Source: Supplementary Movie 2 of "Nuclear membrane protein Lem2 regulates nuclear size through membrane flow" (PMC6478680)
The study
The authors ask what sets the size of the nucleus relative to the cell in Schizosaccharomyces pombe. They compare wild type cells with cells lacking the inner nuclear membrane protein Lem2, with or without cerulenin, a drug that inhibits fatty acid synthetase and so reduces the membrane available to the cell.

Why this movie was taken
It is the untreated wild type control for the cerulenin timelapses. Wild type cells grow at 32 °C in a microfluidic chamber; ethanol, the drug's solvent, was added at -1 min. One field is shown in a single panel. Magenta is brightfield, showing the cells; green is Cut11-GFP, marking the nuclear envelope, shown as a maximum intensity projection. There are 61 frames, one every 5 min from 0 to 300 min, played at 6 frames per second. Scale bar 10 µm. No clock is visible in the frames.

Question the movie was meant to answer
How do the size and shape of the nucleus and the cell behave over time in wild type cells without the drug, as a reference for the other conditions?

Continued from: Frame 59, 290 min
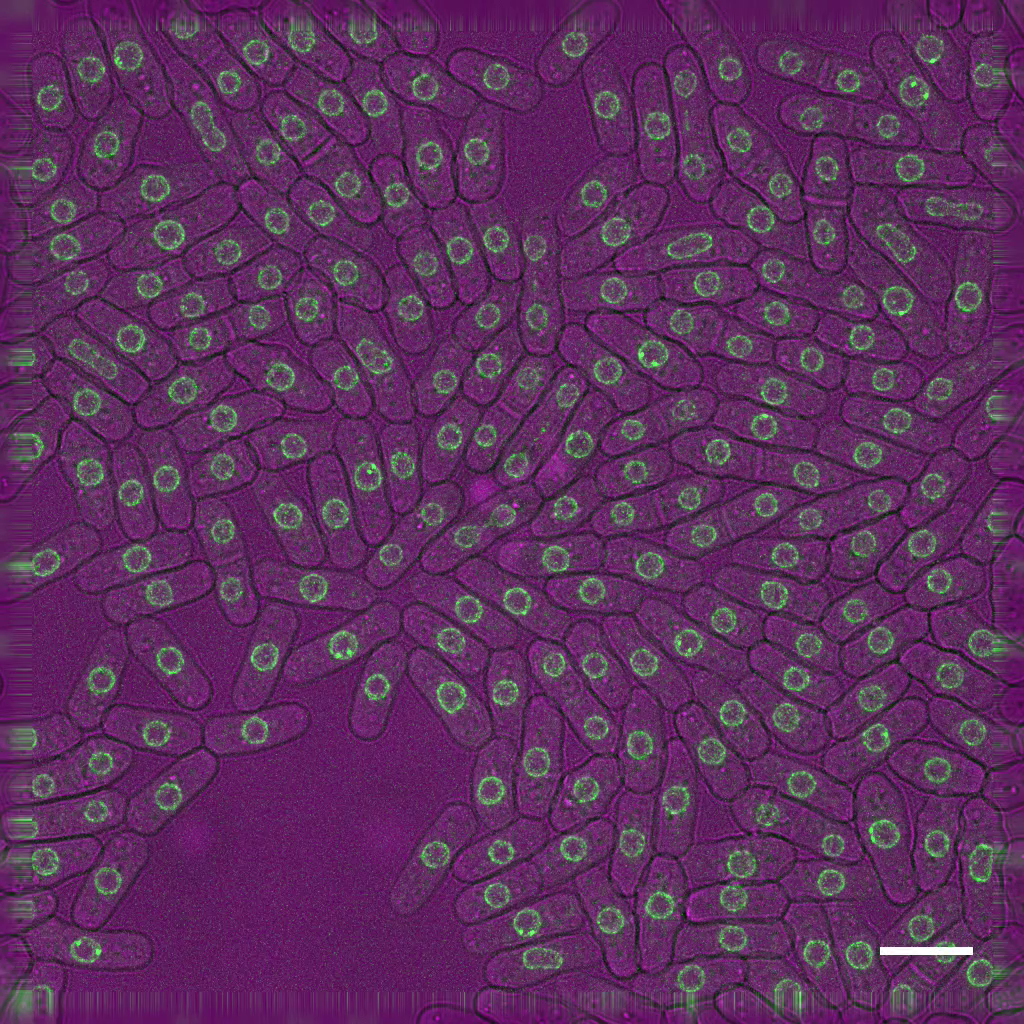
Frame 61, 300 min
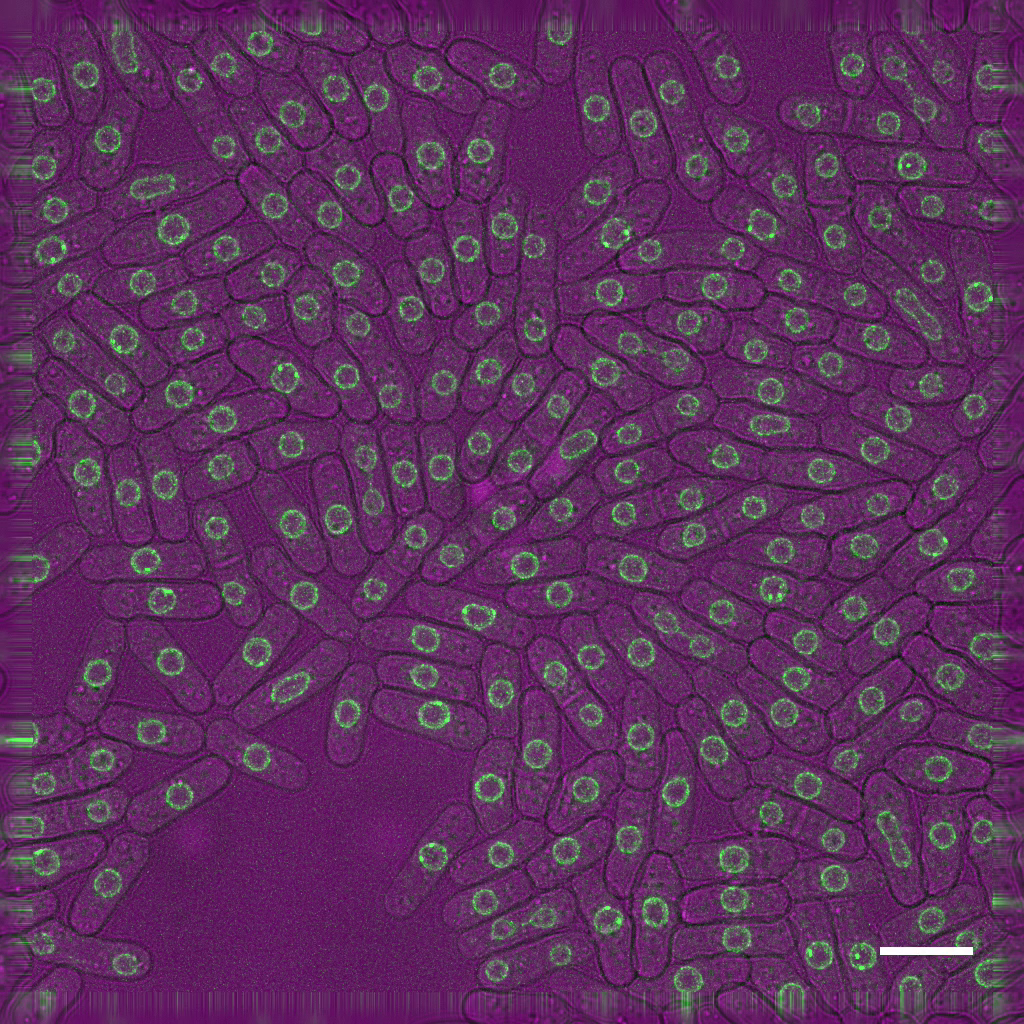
Mitosis restores nuclear shape once more, and the movie ends with division still under way. Near the field's centre, a lobed nucleus at 290 min becomes two daughters joined by Cut11 beads at 295, and both are round now. Several other nuclei bulge or become oval beside bright Cut11 at 295, then form either long dumbbells or bridged daughters by 300. Spindle forces probably deform a yielding envelope first, and aligned elongation then smooths it.

Most capsules present at 290 min have become paired nuclei, many well spaced, and fresh foci mark further cells entering mitosis. Septated cells continue to separate more slowly.

Over 300 min, wild type cells have repeatedly grown and divided around smooth interphase nuclei, with brief mitotic distortions and similar-sized daughters. The baseline is therefore consistent with coordinated nuclear and cell growth and adequate envelope supply, although constancy of the volume ratio needs measurement, and membrane supply itself is not labelled.

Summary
Fission yeast here grow as rods, each keeping a round nucleus near its middle, then divide the nucleus inside a largely intact envelope before building a septum. Cells began asynchronous at 0 min, and the nuclei in the field rose roughly threefold by 300 min, from about 60 to 200. Long cells held larger nuclei than newborn ones. Cut11 foci, probably at spindle poles, appeared about 5–15 min before the nucleus stretched into a capsule. Two daughters followed within about 5–10 min, often joined by a short-lived Cut11 bridge. Septa usually appeared 10–20 min after the nucleus split, and cells parted after about 30–40 min. The isolated central pair showed that neighbours are not synchronised: one divided its nucleus at 105 min, the other at 145, and they separated 40 and 30 min later. A minority of nuclei became angular at mitotic entry (120, 180 and 185 min) or strongly bulged or folded (from 205 min), but those followed to division gave round, similar-sized daughters. The spindle probably elongates the nucleus, while envelope membrane, probably drawn from the connected ER, supplies the extra surface.

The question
Without drug, wild type nuclei enlarge as cells lengthen, stay round through interphase, and divide into two similar, smaller nuclei. The movie answers clearly for shape: the 0, 125, 250 and 300 min frames show round interphase nuclei, and 205 and 250 min show that exceptions accompany mitosis. It answers partly for size. In the central pair, cell length roughly doubled before mitosis (about 7.5 to 14 µm), while nuclear diameter grew from about 2.3 to 2.6–2.8 µm, a 1.5- to 1.9-fold rise in volume. That is roughly in step with cell growth, but too rough to test a constant ratio. At division, nuclear diameter fell about 1.26-fold (85 divisions), as expected when one sphere splits into two at constant total volume, which needs about 26% more envelope (PMC1993828). A projection hides nuclear depth, so these volumes assume spheres. The movie alone cannot show that fatty acid synthesis or Lem2 maintains this behaviour; that needs the drug and mutant movies. Solvent caused no visible disturbance.

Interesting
1. Some nuclei bulge or fold beside Cut11 foci just before elongating (205, 230, 245–250, 265 min; milder at 120 and 180–185), then yield round daughters. Off-axis spindles may push a yielding envelope, or surface may briefly exceed need. The distortion is clear; the cause is uncertain. Imaging labelled tubulin in three dimensions, with and without microtubule depolymerisation, would test this.

2. Daughters often move back toward each other after their bridge fades, by more than 1 µm in about three quarters of 80 tracked pairs; one pair went from about 8 to 5.5 µm (130–150 min). Cytoplasmic microtubules may centre each nucleus in its future cell. The movement is fairly certain, the mechanism a guess. Depolymerising microtubules after anaphase, or tracking them, would test it.

3. Neighbours differ by tens of minutes in when they enter mitosis, yet the steps after it are regular: septa were most often visible 10–15 min after the nucleus split, and cells parted at about 30–40 min. Nuclear division and septum formation may be triggered by one mitotic exit signal. The timing is fairly certain, though brightfield may reveal septa late; the shared trigger is a guess. Labelled myosin and septum glucan, timed from anaphase with the exit pathway blocked, would test it.

